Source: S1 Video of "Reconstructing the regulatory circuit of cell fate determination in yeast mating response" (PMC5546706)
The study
The authors grow budding yeast (Saccharomyces cerevisiae) strains, each with one GFP-tagged protein, in a microfluidic chip, expose them to a high or an intermediate dose of mating pheromone (alpha factor), and follow growth and protein levels to work out the gene networks behind the different responses.

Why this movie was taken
It is part of a check of several stress-responsive regulators whose activity is mainly controlled by movement between nucleus and cytoplasm. Here the cells carry Sfp1-GFP (green), a transcription factor of ribosome-related genes linked to TOR signalling, in a BAR1+ background. They are in the high-pheromone condition (5.9 µM in the methods). Green is overlaid on a grey transmitted-light image, presumably the phase contrast, that outlines the cells. There is one panel. The study's imaging was every 5 min for about 6 h at 30°C; the movie has 71 frames, but no clock or scale bar is visible, and whether it starts exactly at pheromone addition is not stated.

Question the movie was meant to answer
Does the location of Sfp1 inside the cell change during exposure to a high pheromone dose, and if so how and when, relative to any change in the cells?

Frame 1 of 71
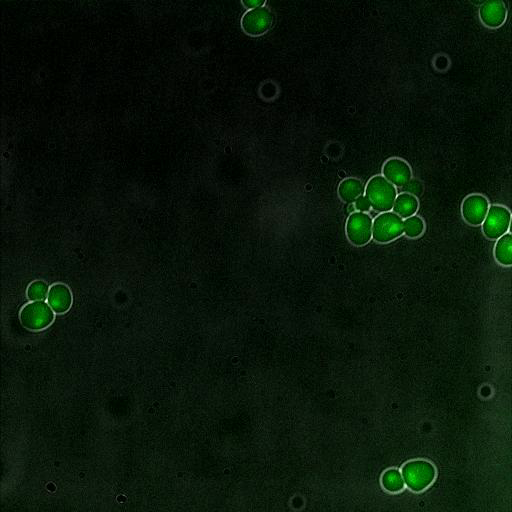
These are budding yeast, presumably mating type a since they are being tested with alpha factor. Pheromone binding to the receptor Ste2 activates a G protein and a MAP kinase cascade ending in Fus3. At high dose, from other work, this arrests the cell cycle in G1 through Far1 and redirects growth from budding to a mating projection. BAR1+ cells also secrete a protease that degrades the pheromone.

Sfp1 links this decision to growth capacity. In well-fed cells, TORC1 and PKA activity help keep it in the nucleus, where it promotes ribosomal protein and ribosome biogenesis genes; inhibiting TORC1 moves it out rapidly (PMC9658999). The experiment asks whether strong mating signalling also moves it.

For now the cells look like a proliferating population: they are round to oval, in small clusters, with small cells still attached as buds and no mating projections. Most larger cells concentrate Sfp1-GFP in one rounded patch, probably the nucleus although no nuclear marker is present, typically about 1.7 times as bright as the rest of the cell body. In one mother this patch lies beside the bud neck, where the nucleus normally sits before division, and in three others it lies on the side facing a small cell. Those four small cells show no clear patch, as expected of buds that have not yet received a nucleus; two of them are also dim and out of focus.

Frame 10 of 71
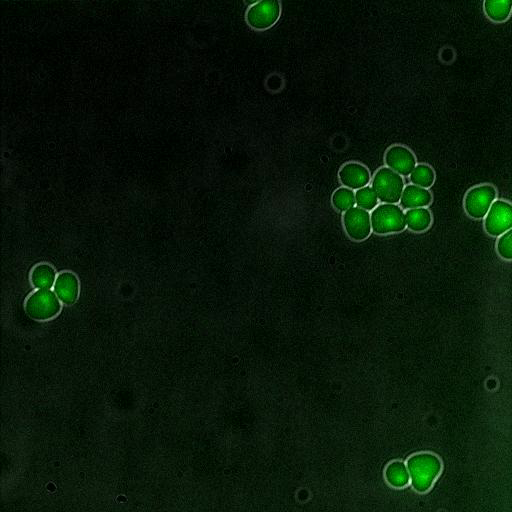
The cells are finishing the cycles they had begun and are not starting new ones, as expected if Far1 blocks entry at G1 but leaves later stages alone. Sfp1 itself reports the divisions: within about 35 min, assuming 5 min per frame, the patch in four clustered mothers moved or split so that each attached small cell gained one, while the mother's own appeared at the far pole and then drifted back. In the central mother it was briefly stretched toward her bud, as an elongated anaphase nucleus would be. The four daughters then swell markedly, the cluster stays at ten cells and no new bud is evident.

Polarised growth is beginning. The large cell of the isolated pair has changed from round to pear-shaped, with a blunt corner that is probably an early mating projection, and some others are becoming less round.

Sfp1 shows no synchronous exit from the nucleus. Patches weakened in two mothers just after division and partly recovered, which fits the dip seen around nuclear division in untreated cells (PMC9658999). Across the field the enrichment is only slightly lower than at the start, about 1.6 times the cell body, so a rapid starvation-like relocation looks unlikely.

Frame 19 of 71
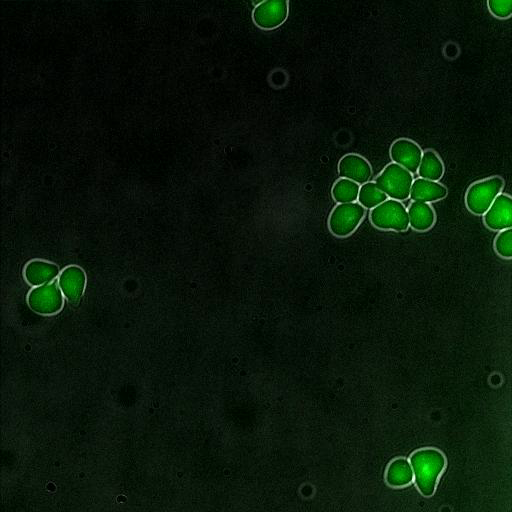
The arrested cells are now carrying out the mating programme, turning general swelling into growth at one site per cell. The blunt corner on the large cell of the isolated pair was indeed an early projection, since it has lengthened into a tapered lobe. The upper cell of the neighbouring chain, the outer cell on the right of the cluster and one cell of the trio have also become pointed, at different times over about 45 min. The cluster still holds ten cells with no clear new bud, consistent with sustained G1 arrest. From other work, Far1 brings Cdc24 to the receptor-activated G protein, and local Cdc42 then directs actin cables and secretion to the tip. The tips point in various directions, as expected in roughly uniform pheromone.

Sfp1 is becoming less concentrated in the probable nucleus. Typical enrichment has fallen from about 1.6 to 1.4 times the cell body, and the share of cells above 1.5 from about 60% to 25%. Cell outlines stay sharp, so defocus alone is an unlikely cause. The pair's projecting cell looks striking because it is the brightest, but its enrichment is only typical. The strongest patches remain in the cluster's upper cell and the round cell at the field's upper edge, which have not visibly projected, and in the trio's upper cell, which is only starting to taper. G1 arrest alone would not predict this fall, since Sfp1 is normally most nuclear in G1 (PMC9658999).

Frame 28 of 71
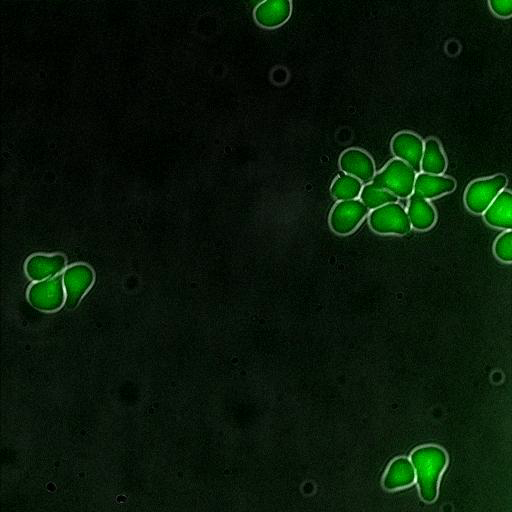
The mating programme is spreading through the population, and the arrested cells now put their growth into narrower projections. The projecting cell of the isolated pair has drawn its tapered lobe out into a blunt finger, suggesting that secretion and wall building stay focused at one persistent polarity site. The outer right cell of the cluster has extended steadily, its upper-right neighbour now tapers, and the upper cell of the trio and the pair's smaller cell have become asymmetric. Inside the cluster, the central cell is pushing a first lobe between its neighbours on the left, and the lower-right cell is tapering into the gap above it. The cluster still holds ten cells without a clear bud, so Bar1 has not degraded enough pheromone to release them, probably helped by fresh medium if the chip is perfused.

Sfp1 continues its gradual loss of nuclear concentration: only about one cell in ten still exceeds 1.5 times the cell body, and late holdouts such as the round cell at the upper edge are fading too. The cell bodies meanwhile brighten. The patch's excess over the body is down about a third from the start, so the change is not only dilution by a brighter body. Lowered TORC1 signalling could explain it, because polarised growth induced by pheromone reduces TORC1 activity in other work (cited in PMC9658999), but thickening cells also add signal above and below the nucleus.

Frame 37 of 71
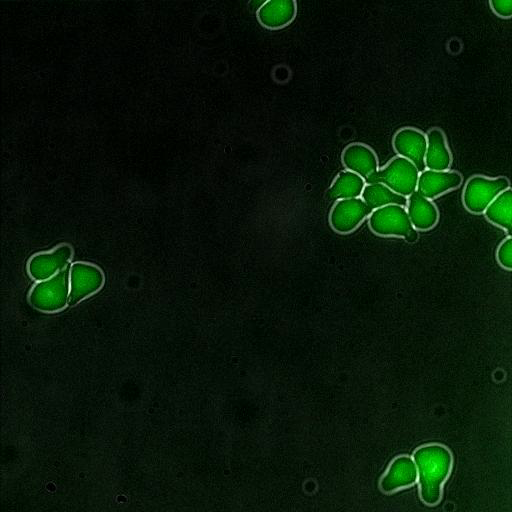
More cells are now carrying their polarity site through to a true projection, while growth at the first one has slowed. The trio's upper cell and the pair's smaller cell have turned their asymmetry into blunt lobes, and the cluster's upper-right cell has narrowed and lengthened. The central cell's first lobe now wedges under its upper-left neighbour. The pair's older finger gained little length while its body widened slightly, so secretion there may be less focused at the tip. The trio's right-hand cell has broadened toward a new, outward corner, which could reflect a shifting polarity site or a rotated cell.

The cluster's bottom cell has pushed a small knob out of the notch seen at its edge since about frame 20. The cell body tapers into it, so a narrow projection is more likely than a bud, although its rounded tip leaves some doubt; elsewhere no clear bud appears.

Sfp1 keeps losing contrast between the probable nucleus and the rest of the cell. No cell now stands above 1.5 times its body, and the typical value has slipped from about 1.33 to 1.28. The pair's projecting cell again shows a bright centre, but it is the brightest cell overall and its enrichment is ordinary, so it is no sign of renewed retention.

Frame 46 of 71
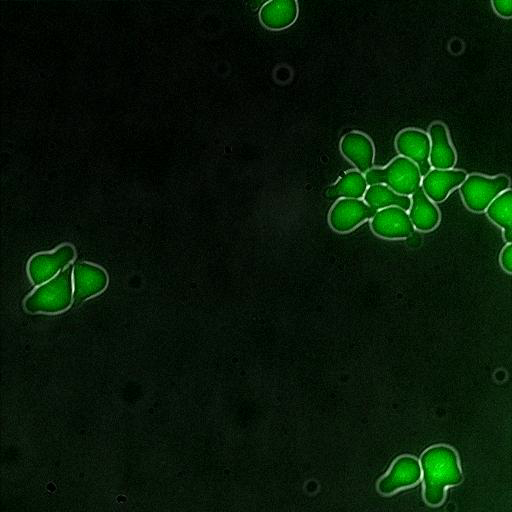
The cells remain committed to mating growth, and some now replace an old polarity site with a new one. The pair's first finger has hardly lengthened, while from about frame 40 its body has pushed out a second corner on the side away from its partner. The cluster's outer right cell does the same: its tip has stalled as it meets the chain, and a new lobe has swelled from its lower flank since about frame 42. In other work, many cells make second projections at high pheromone (PMC2586657), and signalling proteins such as Ste50 leave the first tip and move to the second (PMC9767377). Cdc42 and secretion probably relocate in the same way here.

Others are later with their first projection: the trio's lower cell has formed an outward lobe, and several cluster cells have tapered or extended into gaps between neighbours. A boundary remains where the cluster's right-hand tip meets the chain, as expected if all are the same mating type.

The knob below the cluster has enlarged only slightly over about 45 min, which argues against a normally growing bud.

Sfp1 stays mostly diffuse, with typical enrichment near 1.26 times the cell body. The second sites therefore arise without a clear, population-wide nuclear shift.

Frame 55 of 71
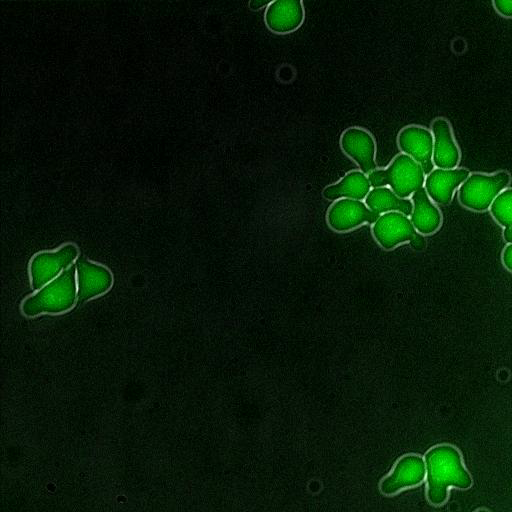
The cells stay committed to mating growth, and the switch to a second polarity site is now clearer. In the pair's larger cell, the second corner has grown steadily into a broad lobe while the first finger stayed nearly the same length, so most secretion and wall building have probably moved to the new site. The cluster's outer right cell has likewise drawn its lower lobe into a blunt point beside the chain while its first tip stayed put. The trio's lower cell has narrowed its lobe into a blunt projection and its right-hand cell has tapered further outward.

The knob below the cluster is joined to the bottom cell by a tapering shoulder. With its slow growth, this favours a projection over a bud. That cell's body has also bulged on its outer side since about frame 53, possibly a second growth site, though rotation could contribute. The cluster still holds ten cells, so arrest persists.

Sfp1 still fills the cell bodies, and dimmer signal in the projections probably reflects their thinness. Enrichment has settled at about 1.26 times the cell body. Small brighter areas in a few cells come and go, giving no evidence of sustained nuclear return or further exit as new projections form.

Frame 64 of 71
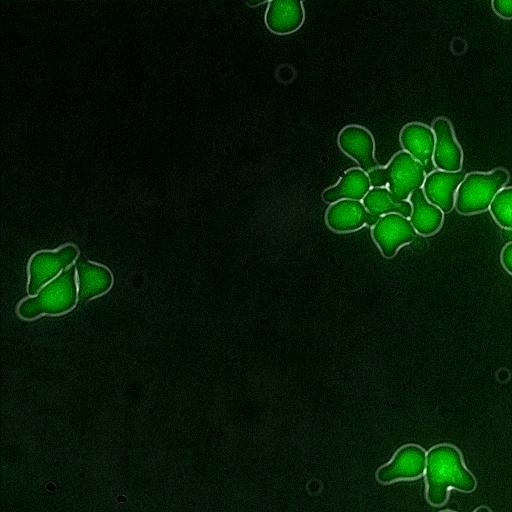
The arrested cells are still moving growth to new cortical sites. The bottom cell of the cluster is clear: its outer bulge sharpened progressively into a second projection while the knob failed to enlarge, which makes rotation a less likely explanation for the bulge. The central cell now joins in. Its first lobe, toward the upper left, has been static and dim, while from about frame 59 its body has pushed a new lobe downward toward its smaller neighbour. As in the pair's larger cell, Cdc42 and secretion have probably moved to new sites. In that larger pair cell, the second lobe has extended and tapered slightly beside a static first finger. The knob has dimmed, perhaps by leaving focus.

Other cells persist with their existing site: the trio's lower cell has lengthened its blunt finger slightly, and the pair's smaller cell has extended slightly. The trio's upper cell has drawn its lower end into a point, possibly another second site. The cluster still holds ten cells without a clear bud, so pheromone signalling still appears to hold the arrest.

Sfp1 stays abundant and mostly diffuse. Small bright spots in some cells come and go and are too small for whole nuclei, so these second projections also form without evident nuclear re-entry or a synchronous shift.

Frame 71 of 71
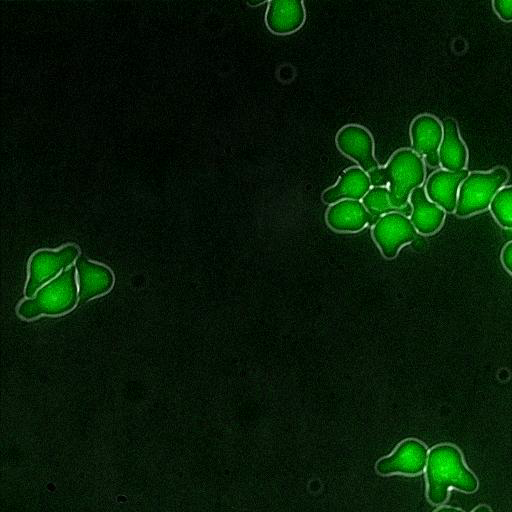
The arrested cells are still growing, and the main new growth is the central cell's second projection. Its lower lobe, on the opposite side from the static first lobe, has lengthened steadily until it overlies the smaller cell below. A boundary is still visible where the two overlap, so this looks like stacking rather than fusion. In the crowded cluster this growth probably also pushes neighbours apart: the two upper cells have shifted outward, one tilting, and much of their change is therefore displacement rather than new wall building. The bottom cell, the outer right cell and the isolated pair's larger cell keep two growth sites each with little further extension, so a third site is not evident. The cluster still holds ten cells without a clear bud, so the arrest lasts to the end.

Sfp1 remains broadly distributed, with soft central brightness in some cells. Across the movie, the probable nuclear patch fell from about 1.7 to 1.27 times the cell body, mostly before frame 30 as projections formed, without a synchronous exit or sustained return. Outlines stayed sharp, so defocus does not explain it, and reduced nuclear retention is likely. Without a nuclear marker, thickening cells with brighter cytoplasm keep its true size uncertain.

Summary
Times assume 5 min per frame from frame 1. Pheromone signalling through Ste2 and Fus3 is known to arrest yeast in G1 and redirect growth to a Cdc42-marked site, while TORC1 and PKA help keep Sfp1 in the nucleus to support ribosome production (PMC9658999).

At 0 min the population looked proliferative, with attached buds and most larger cells enriching Sfp1 in a probable nucleus. Within about 35 min four clustered mothers divided that patch with their buds, and no new bud was evident afterwards. By 45 min the daughters had swollen and one cell was becoming pear-shaped. Projections appeared asynchronously, clearly in several cells by 90 min and in more through 180–225 min. Four cells then started a second projection while the first stalled: the isolated pair's larger cell from about 195 min, the cluster's outer right cell from about 205 min, its bottom cell from about 260 min and its central cell from about 290 min. The cluster held ten cells without a clear bud to 350 min, so high-dose arrest appears sustained despite Bar1. Visible cell area roughly doubled, so growth continued throughout.

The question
The movie answers this largely. Sfp1 becomes less concentrated in the probable nucleus, gradually and incompletely. The patch is typically about 1.7 times as bright as the cell body at the start, 1.6 at 45 min, 1.4 at 90 min, 1.33 at 135 min and 1.26 from about 195 min to the end. The share of cells above 1.5 falls from about 80% to 25% by 90 min and to none by 180 min. All twelve cells followed individually show the fall, at different times, and no synchronous exit or sustained return is seen, including when second projections form. The change therefore accompanies arrest and first polarised growth. Outlines stay sharp, so defocus is not the cause, and cells of equal size show the same fall. The patch's excess over the body drops by about 40% while the body brightens by about 60%, so both contribute. Thickening cells could produce part of this, and without a nuclear marker or untreated cells the true size and cause remain uncertain.

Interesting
Second projections start as first ones stall, in four cells. This could mean that a polarity site expires when no partner is found; other work reports second projections at high dose (PMC2586657), with Ste50 leaving the first tip for the second (PMC9767377). I am confident of the pair, outer right and bottom cells, and fairly confident of the central one. Imaging Cdc42-GTP and Spa2 would show whether one site relocates or two compete.

First projections begin at very different times, from before frame 10 to about frame 40, under presumably shared pheromone. Cell-cycle position or size at exposure may set the delay; confidence is high for the asynchrony, low for the cause. Synchronised cells carrying Whi5 and Fus1 reporters would separate cycle timing from signalling strength.

Sfp1 leaves during a G1 arrest, although in cycling cells it is most nuclear in G1 and varies by only about 10% around its mean (PMC9658999). Polarised growth lowering TORC1 activity could explain this. Cells that projected earlier tended to lose enrichment earlier, but the trend over twelve cells is weak and has exceptions. Z-stacks with a nuclear marker, in cells arrested with and without polarised growth and in mutants lacking the TORC1 inhibitor Iml1, would test it.

